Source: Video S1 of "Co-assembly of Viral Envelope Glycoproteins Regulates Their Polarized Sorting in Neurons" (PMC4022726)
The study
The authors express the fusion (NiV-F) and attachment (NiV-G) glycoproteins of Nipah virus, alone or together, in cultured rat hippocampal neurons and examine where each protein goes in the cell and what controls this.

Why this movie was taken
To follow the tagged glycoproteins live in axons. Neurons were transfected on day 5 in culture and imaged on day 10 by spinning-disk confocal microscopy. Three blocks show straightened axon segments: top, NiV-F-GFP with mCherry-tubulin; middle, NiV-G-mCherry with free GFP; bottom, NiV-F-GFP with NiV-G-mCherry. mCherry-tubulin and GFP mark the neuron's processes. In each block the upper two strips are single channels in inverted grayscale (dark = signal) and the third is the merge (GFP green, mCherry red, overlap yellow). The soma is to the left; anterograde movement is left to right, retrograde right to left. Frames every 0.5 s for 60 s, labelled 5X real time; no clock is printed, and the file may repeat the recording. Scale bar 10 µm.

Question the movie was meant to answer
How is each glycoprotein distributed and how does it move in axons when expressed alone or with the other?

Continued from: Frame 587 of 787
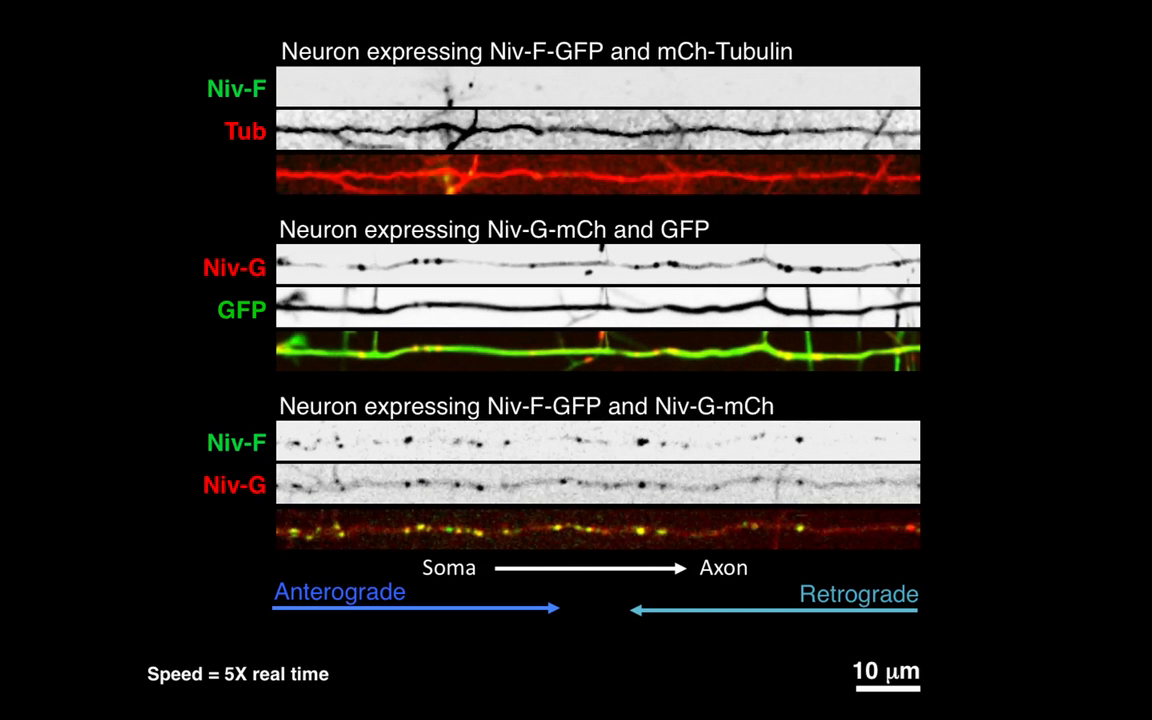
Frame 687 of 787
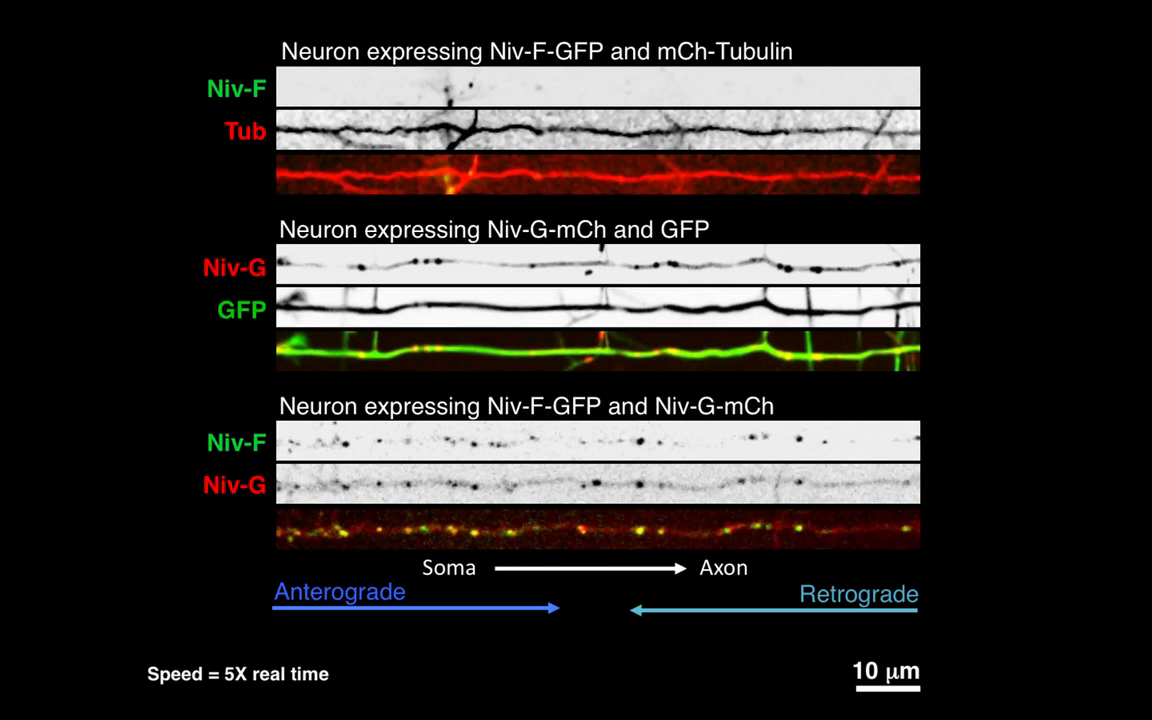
NiV-G now makes the clearest long outward run in the coexpressing axon. A large, NiV-G-rich carrier enters at the soma end around frame 598, passes paused shared puncta and is nearing the big mid-axon one by frame 687. It covers about 50 µm without an obvious long pause, at roughly 2.5 µm/s. That is near the top speed of a KIF1A cargo in other neurons (2.45 µm/s for BACE1, PMC5132087) and suggests a fast kinesin, perhaps of the kinesin-3 family, moving a secretory carrier. NiV-F along its path is faint at most, so NiV-G can travel outward with little NiV-F.

NiV-F and NiV-G also travel outward together. A bright shared punctum passes the big mid-axon one and advances from about 8 µm before it to about 17 µm beyond it, in steps of 1 to 2 µm/s with a pause. Another shared carrier passes the distal anchored punctum and continues toward the distal end, at over 2.5 µm/s at first. A weaker shared one returns somaward through mid-axon, so traffic stays mixed.

The big mid-axon punctum and the distal one stay put throughout, probably tethered or waiting for motors. The other axons remain held.

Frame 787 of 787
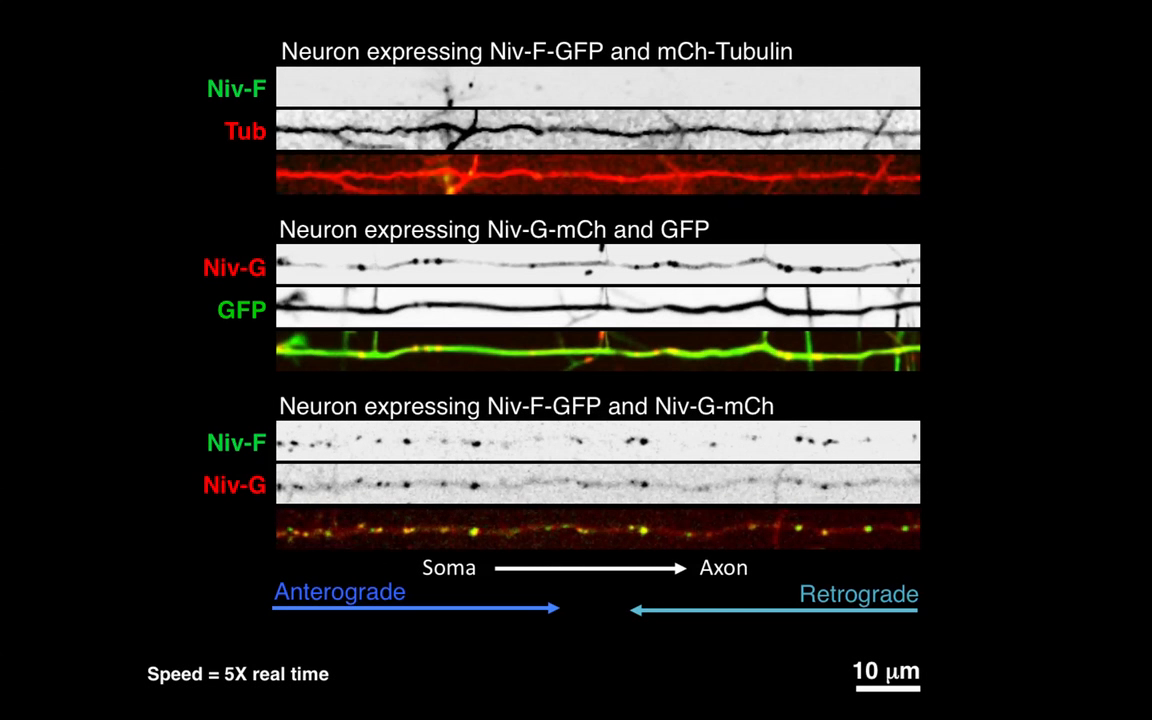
NiV-G's fast carrier continues outward past the big mid-axon punctum and the distal anchored one and leaves the far end of the segment by about frame 752. It covers the second 50 µm without a visible pause at 3 to 4 µm/s, faster than before, which strengthens the case for a fast kinesin. NiV-F along it is at most faint, so NiV-G does not need much NiV-F to go outward.

NiV-F and NiV-G share slower, halting compartments. A bright shared punctum leaves the soma-proximal stretch and advances about 20 µm outward at roughly 1.2 µm/s, then draws up beside an anchored one. The shared carrier that passed mid-axon reaches the distal anchored punctum, pauses, and a shared spot then settles about 4 µm beyond it. The two large anchored puncta hold throughout. A NiV-F-rich spot moves farther out and halts, while near the end another enters from the distal end and runs homeward at about 2.5 µm/s with only weak NiV-G, so some sorting apart is possible.

Overall, NiV-F is sparse in the axon when alone and abundant with NiV-G, consistent with NiV-G aiding its entry or retention, though each condition is a single axon.

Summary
Membrane glycoproteins made in the soma reach the axon in carriers that motors move along microtubules. The three recordings play in turn, so only the block playing at a given time tests movement. NiV-F alone, up to about frame 271, was nearly absent from a continuous, tubulin-filled axon. Two carriers nevertheless ran toward the soma at about 2.5 and 3.5 µm/s, while a few weak spots stayed or crept. NiV-G alone, about frames 281–550, occupied the axon as puncta that ran, paused, bunched and sometimes reversed. Most movement was toward the soma at 1 to 2 µm/s, consistent with dynein, with fainter outward carriers at 2 to 3.5 µm/s. A convoy crossed mid-axon by frame 501, then parted in both directions. With both expressed, about frames 551–787, NiV-F and NiV-G shared most puncta. Shared carriers advanced tens of micrometres outward, often in steps, while others, including the large mid-axon one, held their places. A NiV-G-rich carrier ran outward through the whole 100 µm segment between about frames 598 and 752, at roughly 3 µm/s, with at most faint NiV-F.

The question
The movie answers this in large part for these three axons. NiV-F alone is sparse, and its clear runs go toward the soma (frames 47–271). NiV-G alone enters readily and moves mainly toward the soma in stop-and-go runs, with a minority moving outward (frames 281–550). Coexpressed NiV-F is abundant, about four in five of its puncta also contain NiV-G, and the two move together, mainly outward (frames 553–787). Sharing is not obligatory, because NiV-G-rich and NiV-F-rich carriers also run. This fits NiV-G aiding NiV-F's entry or retention, but cannot separate the two. Each condition is one axon, expression levels are unknown, and the strips within a block run up to a few seconds out of step, so cotransport is best judged in the merge.

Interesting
NiV-G runs mostly homeward when alone, yet outward runs prevail beside NiV-F. NiV-F could alter NiV-G's endocytosis or motor use, or the axons could simply differ. I am fairly confident of the difference between these axons, but not of its cause. Kymographs from many axons matched for expression would test it.

NiV-F alone is scarce in the axon, yet what is there runs home fast, up to 3.5 µm/s. NiV-F is known to need endocytosis for its cleavage (PMC7565975), so these carriers may be endosomes returning it from distal membrane, which would mean that some NiV-F gets out unaided. I am confident of the two runs, not of their cargo compartment. Surface antibody uptake and Rab5 or Rab7 markers would test it.

NiV-G's fast outward carrier differs from the halting shared puncta, so NiV-G may use two carrier types, perhaps secretory vesicles and endosomes. The shared puncta that hold position could be tethered at presynaptic sites or be stalled endosomes. I am confident that they pause, but not why. Simultaneous two-channel imaging with Rab3, Rab7 and Bassoon labels, plus kinesin-3 inhibition, would help distinguish these.

